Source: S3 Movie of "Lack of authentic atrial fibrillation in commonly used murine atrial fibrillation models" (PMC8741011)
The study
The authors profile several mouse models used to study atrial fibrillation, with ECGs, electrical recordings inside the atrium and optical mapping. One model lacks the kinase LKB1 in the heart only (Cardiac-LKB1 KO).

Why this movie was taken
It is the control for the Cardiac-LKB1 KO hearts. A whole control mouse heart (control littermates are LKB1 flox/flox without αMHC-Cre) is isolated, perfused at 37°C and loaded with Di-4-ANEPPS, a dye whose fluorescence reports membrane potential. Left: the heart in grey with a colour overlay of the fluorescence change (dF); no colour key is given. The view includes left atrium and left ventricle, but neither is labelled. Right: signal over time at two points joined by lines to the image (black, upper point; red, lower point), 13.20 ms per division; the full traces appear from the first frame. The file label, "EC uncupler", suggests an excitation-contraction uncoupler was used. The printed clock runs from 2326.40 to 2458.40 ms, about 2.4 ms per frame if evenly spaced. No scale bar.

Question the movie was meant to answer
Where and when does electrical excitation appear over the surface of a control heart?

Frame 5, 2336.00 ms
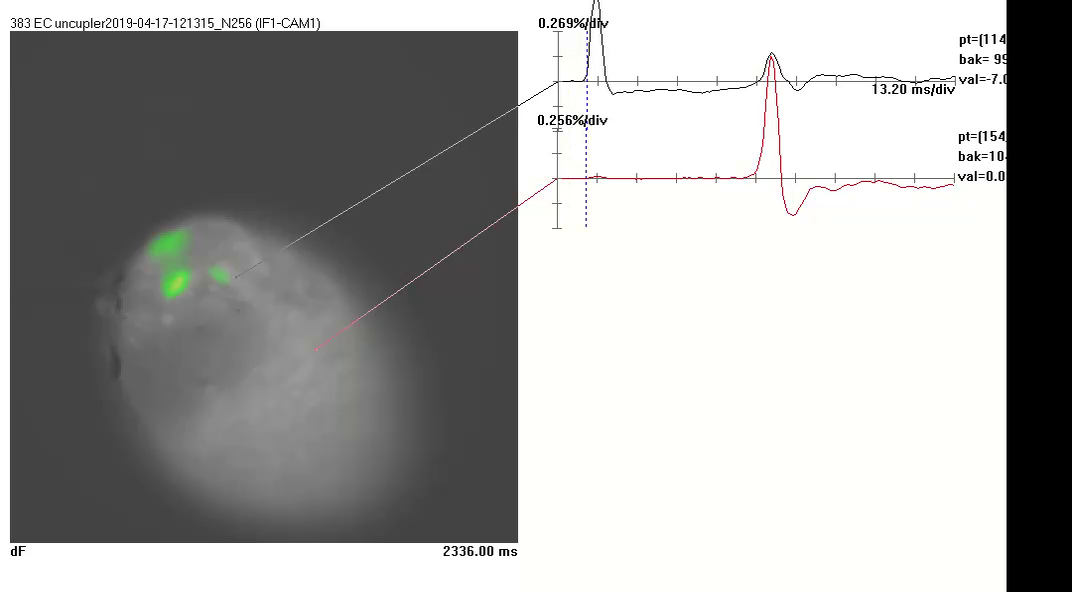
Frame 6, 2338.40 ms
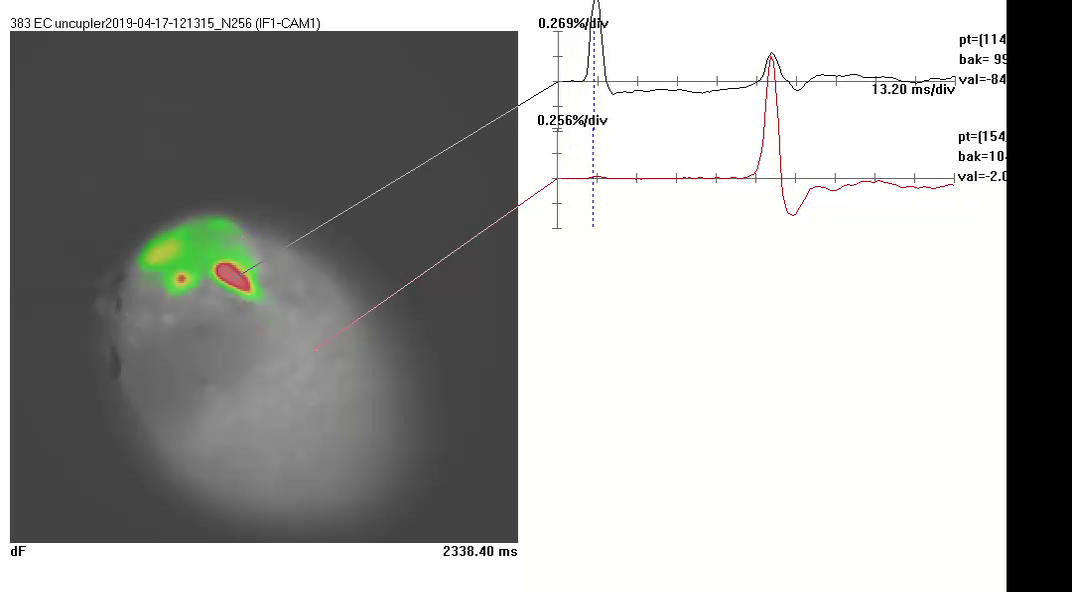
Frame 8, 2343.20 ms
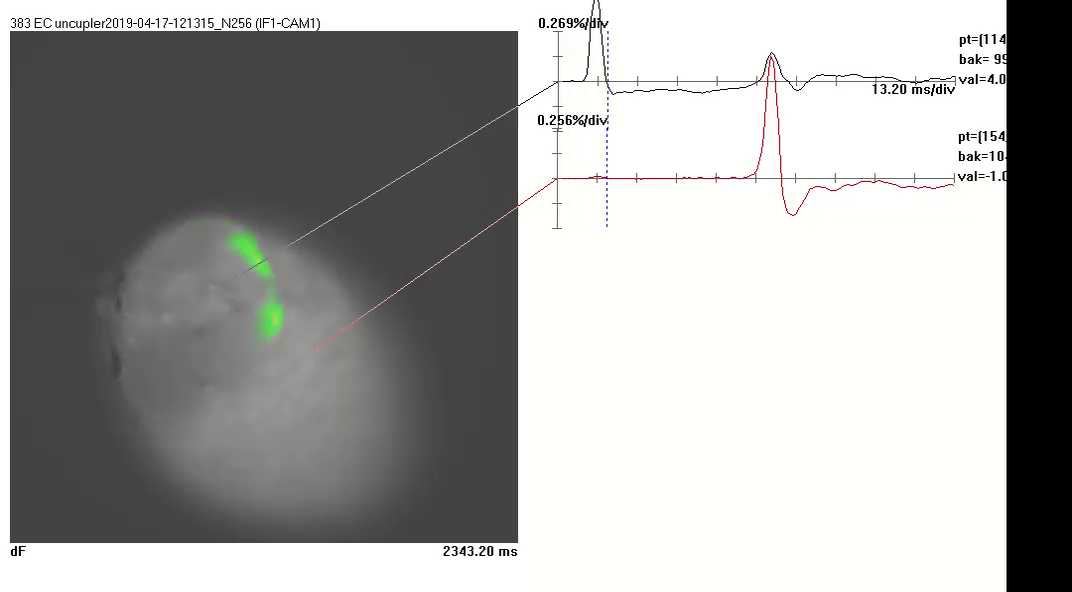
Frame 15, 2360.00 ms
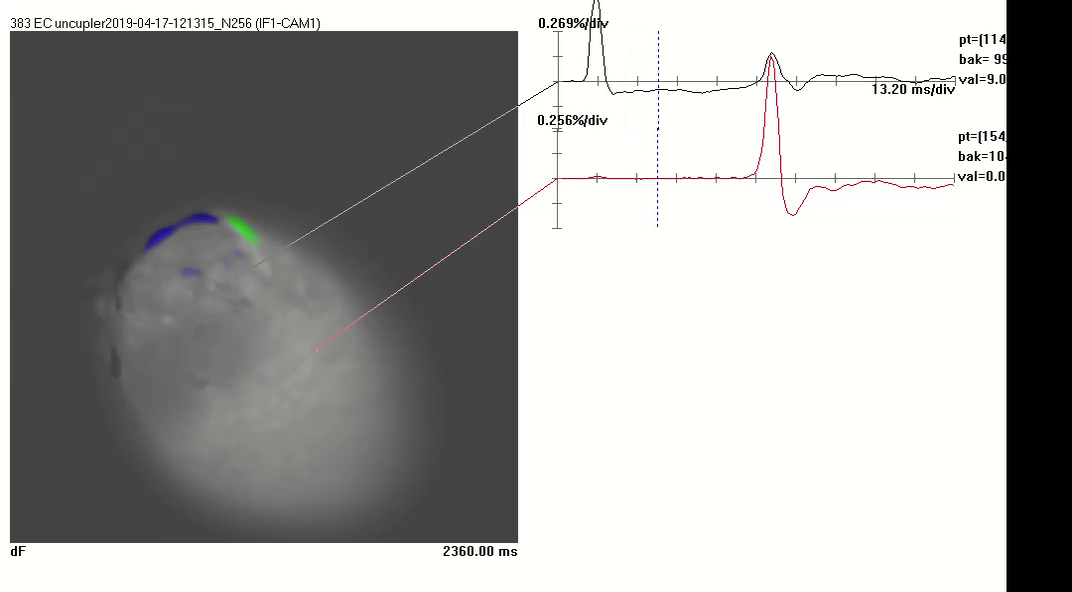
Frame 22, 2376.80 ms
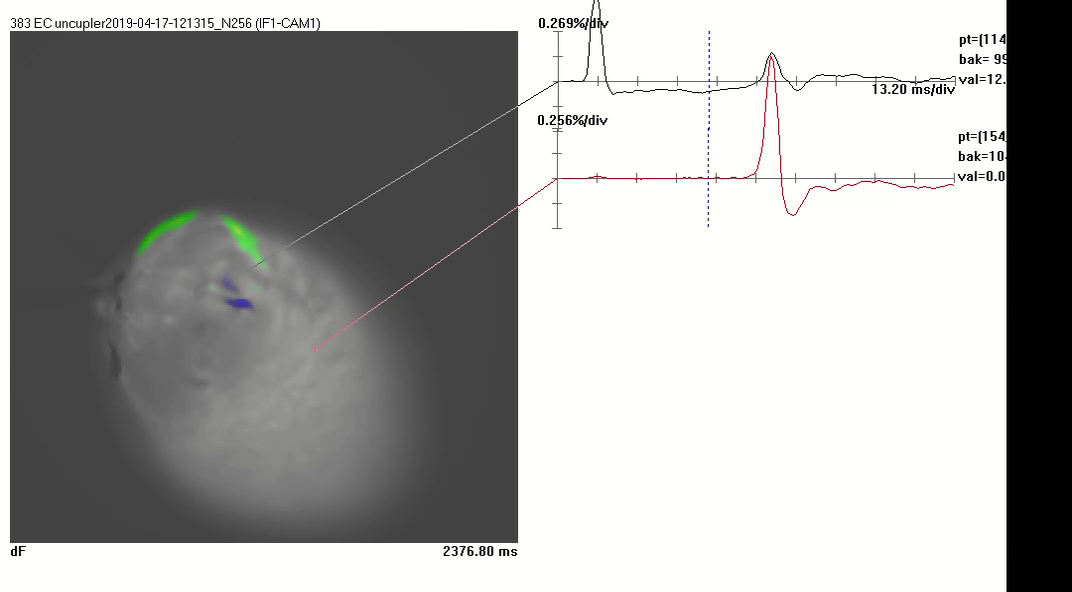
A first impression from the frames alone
The small, long opposite-signed tails roughly cancel the brief spikes, so the signal may be a rate of voltage change and the tails may contain repolarization. Seen: the atrial values of about -7, -84 and -60 are followed by a tail of +7 to +13 lasting some 40 ms. The ventricular values of about -16, -77, a peak near -120 (the printed number is cut off) and -18 are followed by +36, +39, +28, +13 and then +4 to +13 to the end. My rough sums, interpolating frames not on the sheets, give about -150 against +200 for the atrium and -240 against +285 for the ventricle. Inference: a frame-to-frame difference of a depolarizing and then repolarizing membrane would nearly cancel in this way. The ventricular tail would then hold a fast first phase (about 7 ms, roughly 40% of recovery) and a slow one. Established: mouse ventricle has strong early transient-outward-current repolarization. This differs from the notes, which read the opposite-signed ventricular signal mainly as a processing undershoot. A high-pass filter would also balance the areas, and motion contaminates the late values, so this is a lead and not a result.

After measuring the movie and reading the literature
Brief heart signals and tails look filter-made
The short spikes and long opposite-signed tails in this mouse heart movie are probably action potentials reshaped by strong filtering, but the near-cancelling areas do not repeat in the sister movies and repolarization speed cannot be read from them.

This is one beat of one control mouse heart: the left atrium fires, the ventricle follows about 58 ms later. Is the plotted signal voltage, or nearer to its rate of change?

The strongest test of the reader's idea went against it. If dF were a pure difference, spike and tail should cancel over every full beat, as they also should after any linear high-pass filter. In this movie they roughly do, at 2 of 2 points: 1.07 for the ventricle and 1.14 for the atrium. But the ventricular ratio climbs from 0.47 to 1.07 as the window lengthens, so its value depends on where the movie ends. In the two knockout movies from the same software, 0 of 14 clean spikes lie between 0.8 and 1.2 by central estimate; they range from no net tail to 1.5. Baseline reading errors are large for the small spikes. Simulated truncation to whole counts lowers ratios to 0.52-0.82, which explains some but not all of the gap. The decisive test, the raw traces and filter settings, could not be run.

What is seen is firm: the printed sums match the reader's, the spikes are 3.7-4.5 ms wide, and ventricular spikes carry opposite-signed tails in S4 and S5 as well.

A second test favours heavy filtering. Undoing a first-order high-pass gives the action potential each time constant would imply. With weak filtering, 3 of 3 traces imply 90% recovery in only 5-7 ms, shorter than published mouse ventricular values of about 13-79 ms. With a time constant of 5 ms or less, 3 of 3 give 31-52 ms. Ten milliseconds is excluded by the control ventricle alone. Balance was forced in the ventricular traces, and the integrated atrial trace overshoots rest, so this is support and not proof.

The paper's Methods name low-pass or band-pass filters for the movies, without cut-offs, and Fig 5A and 5B plot the same spikes and tails. A first-order high-pass at 30-80 Hz and a short difference look nearly alike in simulation, so the exact operation stays untested. Plain dF with motion remains possible, at about 0.3.

The fast and slow repolarization phases are not established. The control ventricle has them; the S4 ventricle shows one slow hump, and the implied half-recovery time in S3 moves from 18 to 5.6 ms with the assumed filter. Nothing here tests transient outward current.

Verdict: a real feature, probably shaped mostly by processing (about 0.6). The movie should not be used to read repolarization. Nothing biological is left as new.

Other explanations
1. Literal frame-to-frame difference (a special case of the above): about 0.15. For: simulated lags of 0.8-4 ms give FWHM 2.6-4.2 ms, undershoot 0.15-0.22. Against: imbalance in 14 of 14 S4/S5 spikes; paper names band-pass; first-order high-pass at 30-80 Hz gives FWHM 3.7-5.1 ms, undershoot about 0.2 and ratio 1.0, so balance cannot separate them. Second-order high-pass at 30-80 Hz undershoots by 0.53-0.78, deeper than seen (S3 0.31, S4 0.13). One model action potential only. 2. Plain or weakly filtered dF with short action potentials plus motion: about 0.3. For: unequal areas, S5 red excess, relief-like texture late in S3, short published APD50. Against: it implies APD90 of 5-7 ms in 3 of 3 traces, and S4 LV has a smooth beat-locked tail. Weakly against: control atria in S6 stay coloured a median 9.4 ms and CCh atrium in S1 6.5 ms, longer than the 3.7 ms LA spike, but thresholds, filters and preparations differ. 3. Light or baseline drift: about 0.05; tails are beat-locked and end in Fig 5A.

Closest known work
Nearest: the source, PMC8741011 (opened): states low-pass or band-pass filtering and plots the tails, without interpreting them. What is left as new is only the arithmetic on how rate-like the display is; no new biology. PMC6798176 (opened): mouse optical upstrokes with dF/dt traces made deliberately; concerns the upstroke, not the tail. PMC10250535 (opened): table of mouse ventricular APD50/APD90 used here. PMC8971487 (opened): mouse di-4-ANEPPS mapping with blebbistatin and top-hat correction; warns that analysis methods affect interpretation. PMC4157545 (opened): drift and motion distort APD analysis. PMC7264405 (abstract only): motion artefacts in beating versus uncoupled rabbit hearts.

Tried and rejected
Area balance as proof of differentiation: high-pass filters balance too, and S4/S5 do not balance. Integer rounding as full explanation of imbalance: rounding gives 0.86-0.97 and truncation 0.52-0.82, not enough for the lowest values. Straight-segment fits for sampling interval: finer than the 2.4 ms movie step, not fixed exactly. Relief in grey areas to tell displacement from velocity: components mix, no decision. Grey image as raw fluorescence: it shifts with dF far more than raw light would. S1/S6 coloured time as an unfiltered reference: their filters and thresholds are unknown.

